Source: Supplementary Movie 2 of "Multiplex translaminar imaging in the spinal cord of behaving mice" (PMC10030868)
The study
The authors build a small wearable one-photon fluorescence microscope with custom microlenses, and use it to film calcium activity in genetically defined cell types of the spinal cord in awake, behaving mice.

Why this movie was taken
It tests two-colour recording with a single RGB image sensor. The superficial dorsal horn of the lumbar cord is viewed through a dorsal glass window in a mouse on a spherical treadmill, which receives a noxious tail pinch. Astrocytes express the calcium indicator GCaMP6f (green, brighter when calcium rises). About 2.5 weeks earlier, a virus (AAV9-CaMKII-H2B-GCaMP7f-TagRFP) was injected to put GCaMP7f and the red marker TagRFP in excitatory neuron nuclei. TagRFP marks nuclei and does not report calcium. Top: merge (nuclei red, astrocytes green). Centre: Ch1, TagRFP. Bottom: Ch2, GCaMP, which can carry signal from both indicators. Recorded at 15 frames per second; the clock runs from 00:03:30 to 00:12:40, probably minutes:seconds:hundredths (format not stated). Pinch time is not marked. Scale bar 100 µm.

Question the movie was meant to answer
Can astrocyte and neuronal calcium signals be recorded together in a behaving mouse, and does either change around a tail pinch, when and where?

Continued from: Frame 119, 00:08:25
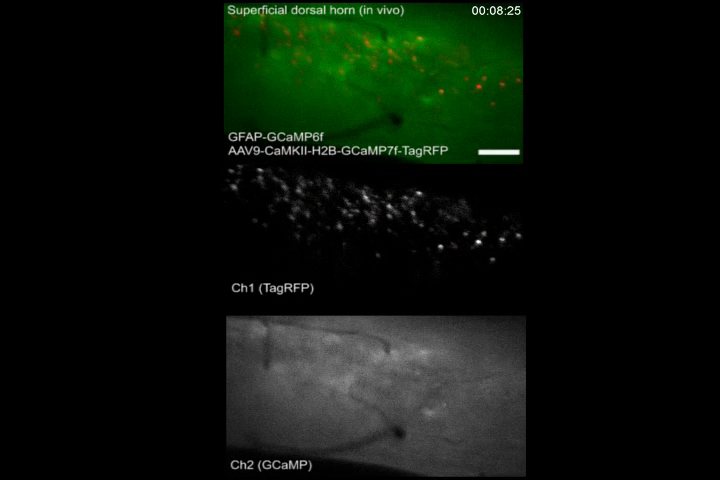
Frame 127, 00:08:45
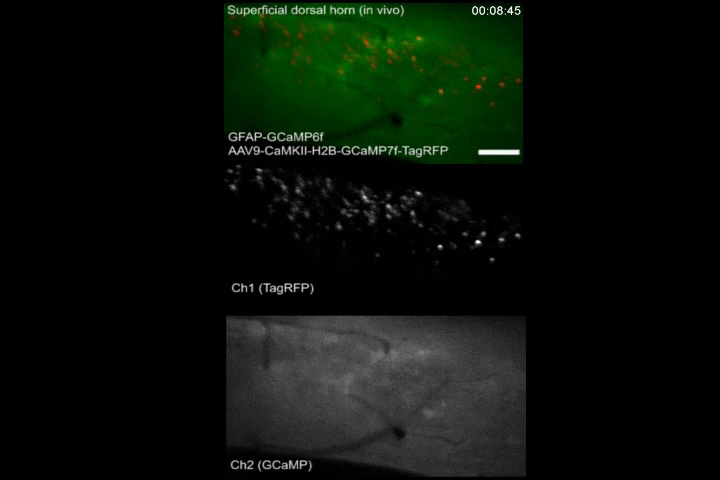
Astrocyte calcium is still returning toward rest, and the slowest local domains are now joining the fall. Diffuse GCaMP dims gradually on both sides of the vessel loop while TagRFP nuclei stay almost level, so net calcium removal remains the best explanation. The thin diagonal and winding vessels stand out more clearly, probably as astrocyte haze thins, though a small focal shift may add to this.

The core flanking the isolated neuron dims in step with the tissue around it, as expected of a late-recovering astrocyte domain. The area bordering the loop also fades, leaving a narrow streak beside the vessel. This could be a perivascular astrocyte process still holding calcium, but it is too faint to identify.

Beside the bent vessel, a compact GCaMP spot remains distinct at its TagRFP nucleus among weaker, softer patches, so this early-responding excitatory neuron may still hold raised nuclear calcium. The isolated nucleus also keeps its weak spot. Neither shows a convincing rebound, and no second neuronal response is evident.

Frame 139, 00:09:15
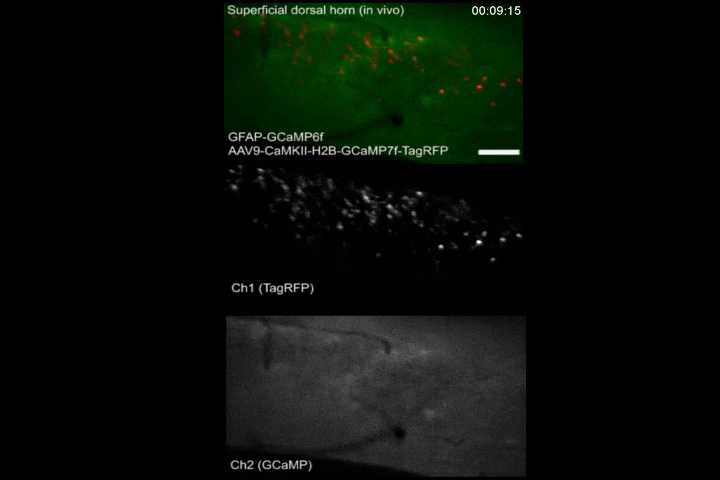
Calcium in the astrocytes is nearing rest: the shared component falls by about a fifth, more slowly than before. Diffuse GCaMP declines on both sides of the vessel loop while TagRFP stays nearly level, which still points to calcium removal rather than weaker illumination. The band bordering the loop looks streakier during a brief shift of the cord midway, then fades into its surroundings, so that moment is probably movement, not a new rise. The core flanking the isolated neuron is dimmer but keeps its contrast relative to the tissue around it, so this domain is clearing no faster than the haze.

Beside the bent vessel, a compact GCaMP spot persists at a bright TagRFP nucleus. Slowly clearing nuclear calcium fits, though an overlying astrocyte remains possible. The isolated nucleus loses part of its residual GCaMP spot and looks more purely TagRFP in the merge, with no sign of renewed firing. Nuclear calcium there is therefore probably still clearing late in the astrocyte recovery.

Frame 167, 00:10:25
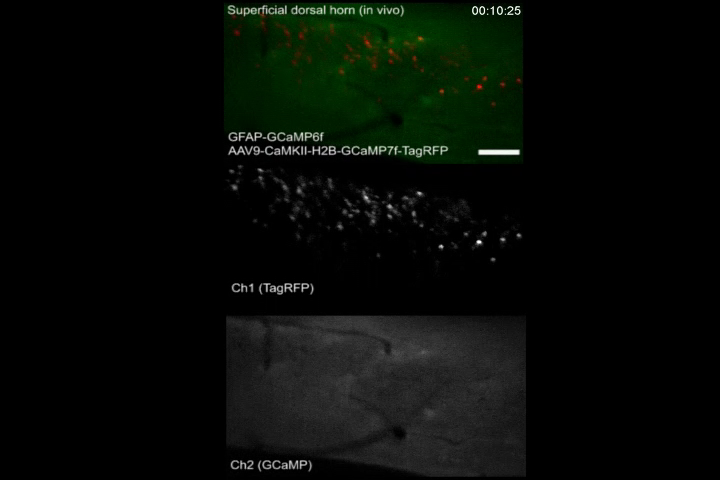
Astrocytes are in the slow tail of recovery: diffuse GCaMP keeps falling across the dorsal horn, but this longer interval brings only about a fifth further drop. TagRFP nuclei stay level, so net calcium removal still explains the loss better than weaker illumination. Removal would be expected to slow as cytosolic calcium nears rest, because the pumps have less calcium to work on.

The soft core flanking the isolated neuron and the compact spot at the TagRFP nucleus beyond the bent vessel both persist while the haze thins around them. Both still stand well above how they looked before the response, when tissue there was nearly even. A cell simply rich in indicator should have looked bright then too, so calcium clearing late fits better, although a small focal change since the start could also expose them. The spot's brief sharpening midway does not last and is not evidence of new firing.

The isolated nucleus loses most of its remaining GCaMP contrast, and no second neuronal or astrocyte response is evident. One branch of the loop vessel looks crisper as the haze clears, though focus may contribute.

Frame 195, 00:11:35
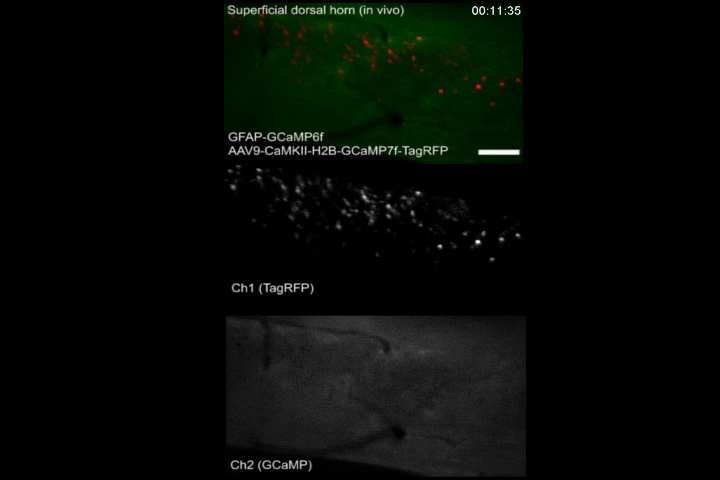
Astrocytes are close to the end of their recovery. Diffuse GCaMP falls by about a seventh across the dorsal horn while TagRFP nuclei stay nearly level, and by the end it is at or just below its level before the response. Net removal into the endoplasmic reticulum and out of the cell remains the likeliest cause of most of the fall, but passing the starting level suggests that GCaMP bleaching, which TagRFP cannot rule out, also contributes.

The soft core flanking the isolated neuron weakens but remains visible at the end, still above its faint starting contrast, which fits an astrocyte domain clearing calcium late. The thin vessel beside it sharpens, so a focal shift may help hide it. The compact spot beyond the bent vessel declines only slightly at its TagRFP partner. Nuclear calcium, or that of an overlying astrocyte, may be clearing very slowly there, or the focus may now favour that cell.

The isolated nucleus is nearly back to its starting contrast. Neither it nor the other labelled neurons show renewed GCaMP signals, so no second response is evident.

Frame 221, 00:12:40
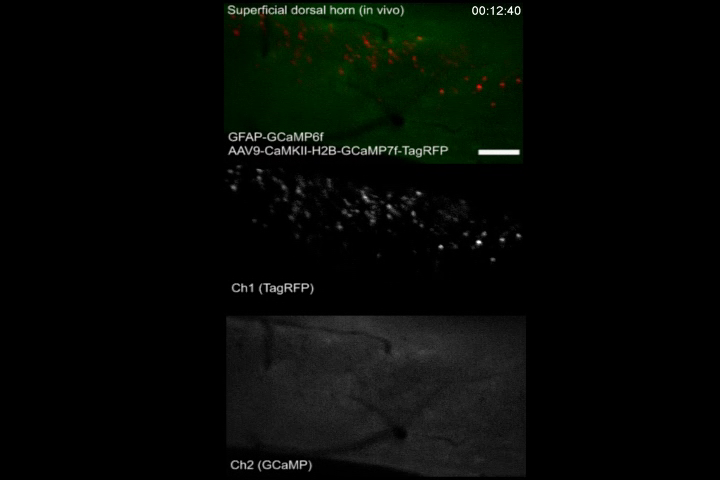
Astrocytes have nearly stopped losing signal and have probably settled close to resting calcium. GCaMP across the dorsal horn dims only slightly while TagRFP stays level, so the fast phase of recovery is over. Leak into the cytosol and removal by pumps are probably coming back into balance. Most of the field ends up to about a tenth dimmer than it began, so slow GCaMP bleaching, or a slightly raised calcium level at the start, probably accounts for part of the remaining drift.

The soft domain flanking the isolated neuron fades further but stays just discernible. A compact spot also remains at the TagRFP nucleus beyond the bent vessel, still above its starting contrast, from slowly clearing calcium or a small change in focus. The isolated nucleus is back at baseline, and no labelled nucleus shows a convincing GCaMP rebound.

Across the movie, both signals begin to rise at about the same time, but a subset of excitatory neurons reaches half of its rise well over a second before the broad astrocyte signal does, if the clock counts sixtieths of a second. The astrocyte rise then peaks later and decays slowly. Both cell types can thus be followed together, but the shared GCaMP channel leaves overlapping signals ambiguous, and the unmarked pinch time means neither response can be firmly tied to it.

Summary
The superficial dorsal horn receives nociceptor input; excitatory neurons relay it, and astrocytes around their synapses respond to transmitter and neuromodulators. At 00:03:30 GCaMP is dim and even, with no evident activity. From about 00:04:20 a subset of excitatory neurons, seven clear cases among nearly sixty labelled nuclei, probably raises nuclear calcium: GCaMP spots appear at TagRFP nuclei and are half risen by 00:04:35 to 00:04:55. Diffuse GCaMP starts creeping up at about the same time, but is half risen only near 00:06:10, while TagRFP changes far less. This fits a tissue-wide astrocyte calcium rise, perhaps driven by noradrenaline and local glutamate releasing calcium from stores. Astrocytes crest at 00:07:00 to 00:07:10, at nearly five times the starting signal, with no visible travelling front. The active nuclei weaken from about 00:06:10, but some stay partly raised: the isolated one keeps about 40% of its peak contrast at 00:08:45 and returns to baseline only near the end. The shared signal is half recovered by about 00:08:10, probably as pumps clear calcium, and by 00:12:40 most of the field is slightly below its starting level, probably through some bleaching. The clock most likely reads minutes, seconds and sixtieths, which makes the whole movie about 9 s long.

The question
Partly answered. Signals attributable to both cell types can be recorded together: at 00:06:10 compact GCaMP spots coincide with TagRFP nuclei on a diffuse astrocyte rise, and by 00:07:30 the astrocyte signal dominates. Neuronal changes are confined to some labelled nuclei, including those beside the bent vessel and in the sparser end. They reach half of their rise about 1.2 to 1.7 s before the astrocytes, although the two onsets cannot be separated. The astrocyte change spans the field, including the darker territory enclosed by vessels, which rises in proportion. Separation is incomplete: both indicators share Ch2, the patch beside the bent vessel is clipped around the crest, and TagRFP itself rises by about a third at responding nuclei, suggesting some GCaMP leak or cell-specific refocusing. With the pinch unmarked and one episode, neither response can be firmly tied to it. In earlier work, strong tail pinch evoked large coordinated astrocyte events several seconds after its onset and running alone did not [PMC4853475]. In this paper's own running trial (Supplementary Movie 4), however, astrocytes brighten about threefold without an indicated pinch, so movement remains a possible contributor.

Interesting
First, labelled neurons differ: the brightest TagRFP nucleus shows no GCaMP gain while dimmer neighbours respond (00:06:10). This could reflect selective nociceptive input or unequal sensor function. Fairly sure of the difference, unsure of the cause. Repeated graded pinches and brushing, followed by marker staining of the same cells, would test it.

Second, the astrocyte rise is nearly simultaneous: half-rise times differ by only about 0.2 s over some 0.7 mm, slightly earlier toward the densely labelled end. This suggests shared drive rather than cell-to-cell spread. Fairly sure of the pattern, although scattered light smooths it. In anaesthetized mice, formalin-evoked dorsal horn astrocyte rises depend largely on descending noradrenaline and α1A-adrenoceptors [PMC8108464]; blocking these locally, with locomotion tracked, would test the drive here.

Third, a soft patch flanking the isolated neuron, with no TagRFP nucleus on it, stays bright as the shared signal falls (00:07:30, 00:08:25), while the neuron's own nucleus keeps a weak compact spot beside it. The patch could be an astrocyte domain with lingering synaptic input or slow clearance. Moderately sure it is astrocytic; an unlabelled nucleus is excluded as a sensor source only if TagRFP reports every transduced cell. Two-photon imaging with spectrally distinct indicators would resolve it.

